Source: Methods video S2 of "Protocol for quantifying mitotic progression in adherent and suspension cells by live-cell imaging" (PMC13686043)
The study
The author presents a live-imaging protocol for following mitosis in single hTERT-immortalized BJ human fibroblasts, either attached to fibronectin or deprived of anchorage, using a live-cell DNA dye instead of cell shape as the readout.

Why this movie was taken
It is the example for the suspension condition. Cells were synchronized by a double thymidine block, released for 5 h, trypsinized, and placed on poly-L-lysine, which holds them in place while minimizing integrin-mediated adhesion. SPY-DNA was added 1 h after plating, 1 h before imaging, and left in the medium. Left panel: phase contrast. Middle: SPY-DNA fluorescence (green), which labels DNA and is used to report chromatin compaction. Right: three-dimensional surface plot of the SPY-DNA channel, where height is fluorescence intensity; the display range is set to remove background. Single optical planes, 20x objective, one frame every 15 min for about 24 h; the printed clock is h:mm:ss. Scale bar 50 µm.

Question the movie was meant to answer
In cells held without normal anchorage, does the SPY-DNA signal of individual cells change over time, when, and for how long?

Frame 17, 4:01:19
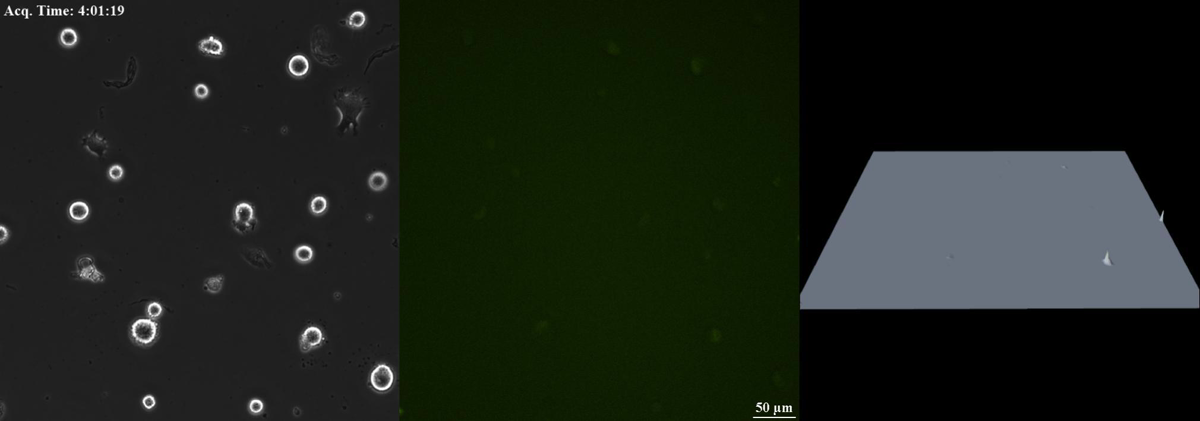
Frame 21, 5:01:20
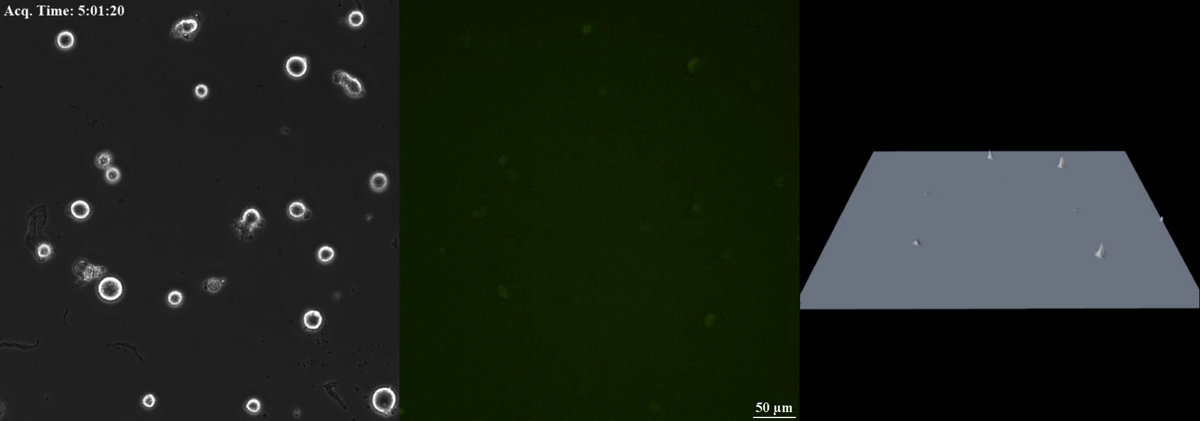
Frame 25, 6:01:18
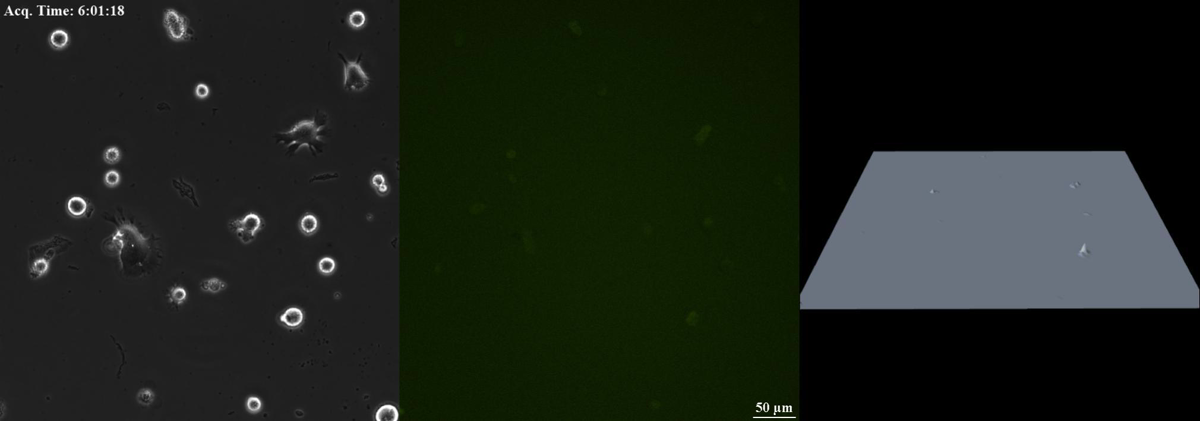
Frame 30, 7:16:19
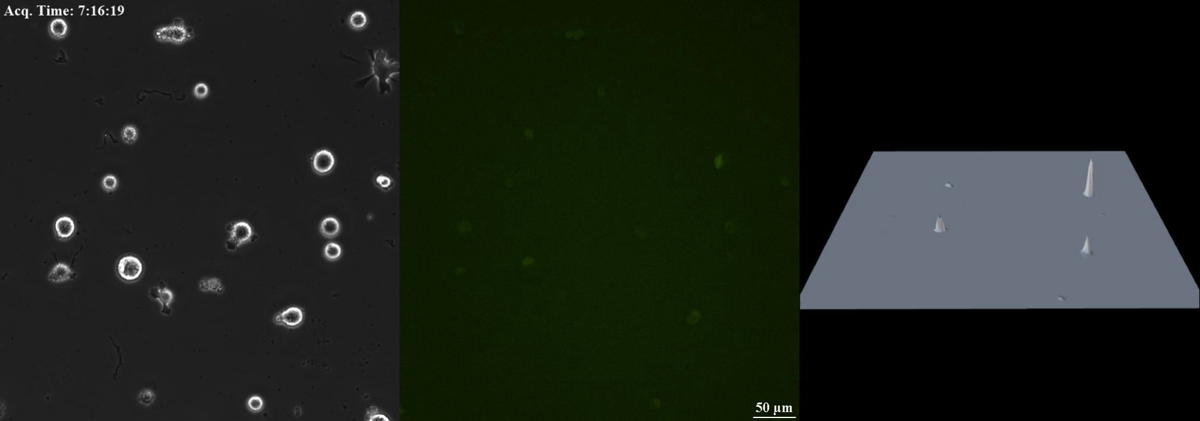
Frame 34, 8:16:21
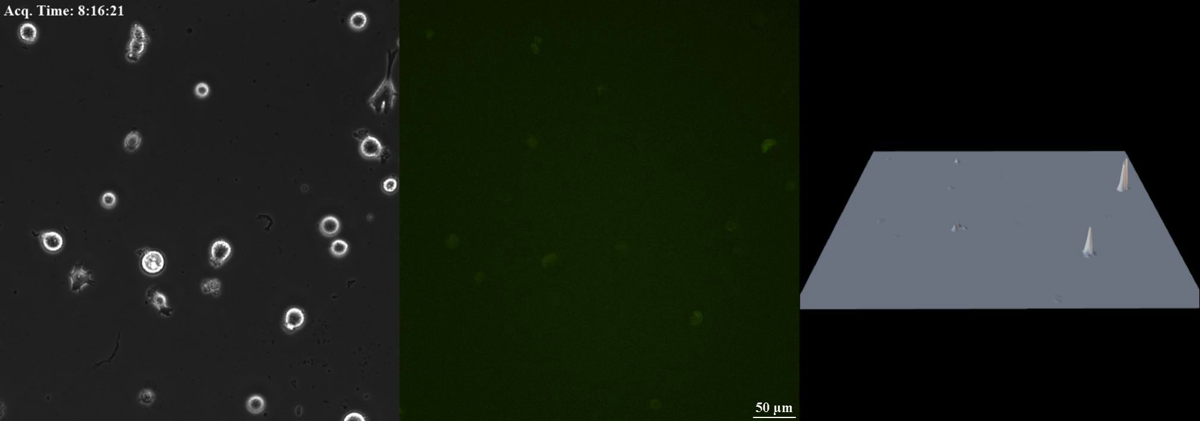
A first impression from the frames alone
The same two cells touch and part early, but touch and join hours later. SEEN: by position, the small pair touching at about 5:01-6:01 is the pair that separates by 6:46, meets again at 10:01 and forms one ovoid by 11:31. Another early contact, small cell on large cell at 4:01, also comes apart. The four joining events all begin at about 9:00 or later. INFERENCE: contact alone is not enough, and cells may gain competence to join hours after plating. ESTABLISHED: trypsin can cleave surface adhesion receptors, cadherins included, which are then resynthesised. Cadherin recovery could therefore set the delay; matrix secretion between cells or rising contractility could too. At least one late contact (23:16) does not last, so the change is not absolute.

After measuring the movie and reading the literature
Two cells touch, part, then join hours later
In one 24-hour movie of detached human fibroblasts, one pair of cells touched briefly and separated, then met again four hours later and stayed together, but the few other contacts in the field do not show that cells in general become able to join only with time.

Detached fibroblasts on poly-L-lysine drift and crawl into one another. The first reader saw one pair touch early and part, then touch later and join, and proposed that cells gain the ability to join only hours after trypsin. The tests that would settle this (cadherin and viability markers, many fields) cannot be run on this movie, and the other movie cannot substitute, because its cells are spread and many touch from the start.

The pair's history is real, in 1 of 1 pair seen to meet twice. Small round B stays nearly still; A rests against it from 5:01 to 5:46 and is free by 6:01. A moves about 67 um away, returns, touches B at 10:01, and by about 11:30 the two are one elongated, lobed body that lasts to the end.

The general rule fails to emerge. Between unrelated live-looking cells, 0 of 2 contacts before 6:00 last and 4 of 6 after 8:30 do, a split that chance gives about one time in five. At the reader's own 9:00 cut there is no difference, since one or two of the lasting contacts begin just before it. Other unions come earlier, though of different kinds: a corpse taken up by 6:31, sister bodies that re-merge by about 7:30 and a ghost body lost within 45 minutes.

I tested one alternative, that the partner had changed. B's DNA signal halves between the meetings, the only fall among 9 round cells measured, and its outline stays sharp. That first looked like a failing cell being engulfed. Three results speak against it as a rule. B only returns to its own level of the first hours. Two of the four lasting unions have DNA signal in both cells. And the small cell that parted from the large one at 4:01 was also weakly stained, yet later spread and crawled. I put this reading at 25%, cadherin-type recovery at 20%, and variable outcomes among crawling cells, with no time rule shown, at 40%.

The parts of the source paper I read, and both supplementary figures, report no contacts; main figure images were not available. The nearest paper shows that fibroblasts lose N-cadherin to trypsin and regain it over hours. What is left as new is a single pair's two meetings, with the cause untested.

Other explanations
1) A failing partner is held or engulfed. For: B's DNA signal halves between meetings, 1 of 9 round cells to do so; D, in the other pair that ends as one round body, is weakly stained (about 1-3, against 4-5 for C); one corpse is taken up early. Against: of the 4 lasting unions only B had a falling signal, D was weak throughout, and 2 of 4 show DNA signal in both cells; the small cell that touched the large one at 4:01 was also weak (1.1 at frame 20) yet parted and later spread and crawled, so weak signal does not mean dying; B's outline stays sharp and it returns only to its own early level. About 25%. 2) Competence gained after trypsin, such as N-cadherin recovery (the first reader). For: known loss and return of N-cadherin in fibroblasts (PMC7787963); 0 of 2 against 4 of 6. Against: that split is compatible with chance, vanishes at a 9:00 cut, and fibroblasts in that paper aggregate within 6 h. About 20%. 3) A's own state (DNA signal rising, possibly mitosis or rounding). Untested. About 8%. 4) Entosis-like entry or true fusion. For: one outline, one DNA spot. Against: persistent lobes; no membrane label. About 5%. 5) Optical overlap or tracking swap. Against: continuous tracks and joint movement for over 13 h. About 2%.

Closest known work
Nearest, opened: PMC7787963, mouse fibroblasts; trypsin-EDTA removes N-cadherin, which returns over hours; PKN2-depleted cells compact late after trypsin but normally after thermal detachment. Same: the proposed mechanism and even the detachment test. Differs: bulk aggregates, no pair followed through two meetings. Opened: PMC6695441, 21 normal tissue cell lines including skin fibroblasts engulf heat-killed cells of their own kind; PMC7864402, dead-cell uptake by fibroblasts rises over 1-4 h; both use added dead cells and fixed time points. Opened: PMC6702736, detached BJ fibroblasts halt late in cytokinesis and a minority become binucleate by furrow regression; closest to the right-edge split and re-merge. Abstract only: PMC5505699, entosis in epithelial cells. Left as new: only the two-meeting history of one pair.

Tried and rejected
Tracking swap: rejected. Bleaching as the cause of B's fall: rejected, 8 of 9 round cells do not fall. Gross defocus of B: unlikely, ring brightness and sharpness hold; small axial shifts of the nucleus remain possible. A 9-hour gate: not supported. 'Joining involves a DNA-dark partner': rejected as a rule, 2 of 4 unions are DNA-positive on both sides. 'Weak DNA signal means dying': contradicted by the weak small cell that parted at 4:01 and later crawled. My first submission put the failing-partner reading at 45%; these checks lowered it to 25%. The earlier rank test (p=0.00025) compares time points of one cell and is not evidence about cells in general. Automatic tracks that jumped or merged (A in frames 17-24; C and D traced back through frames 29-30; B at frame 39) were not used.

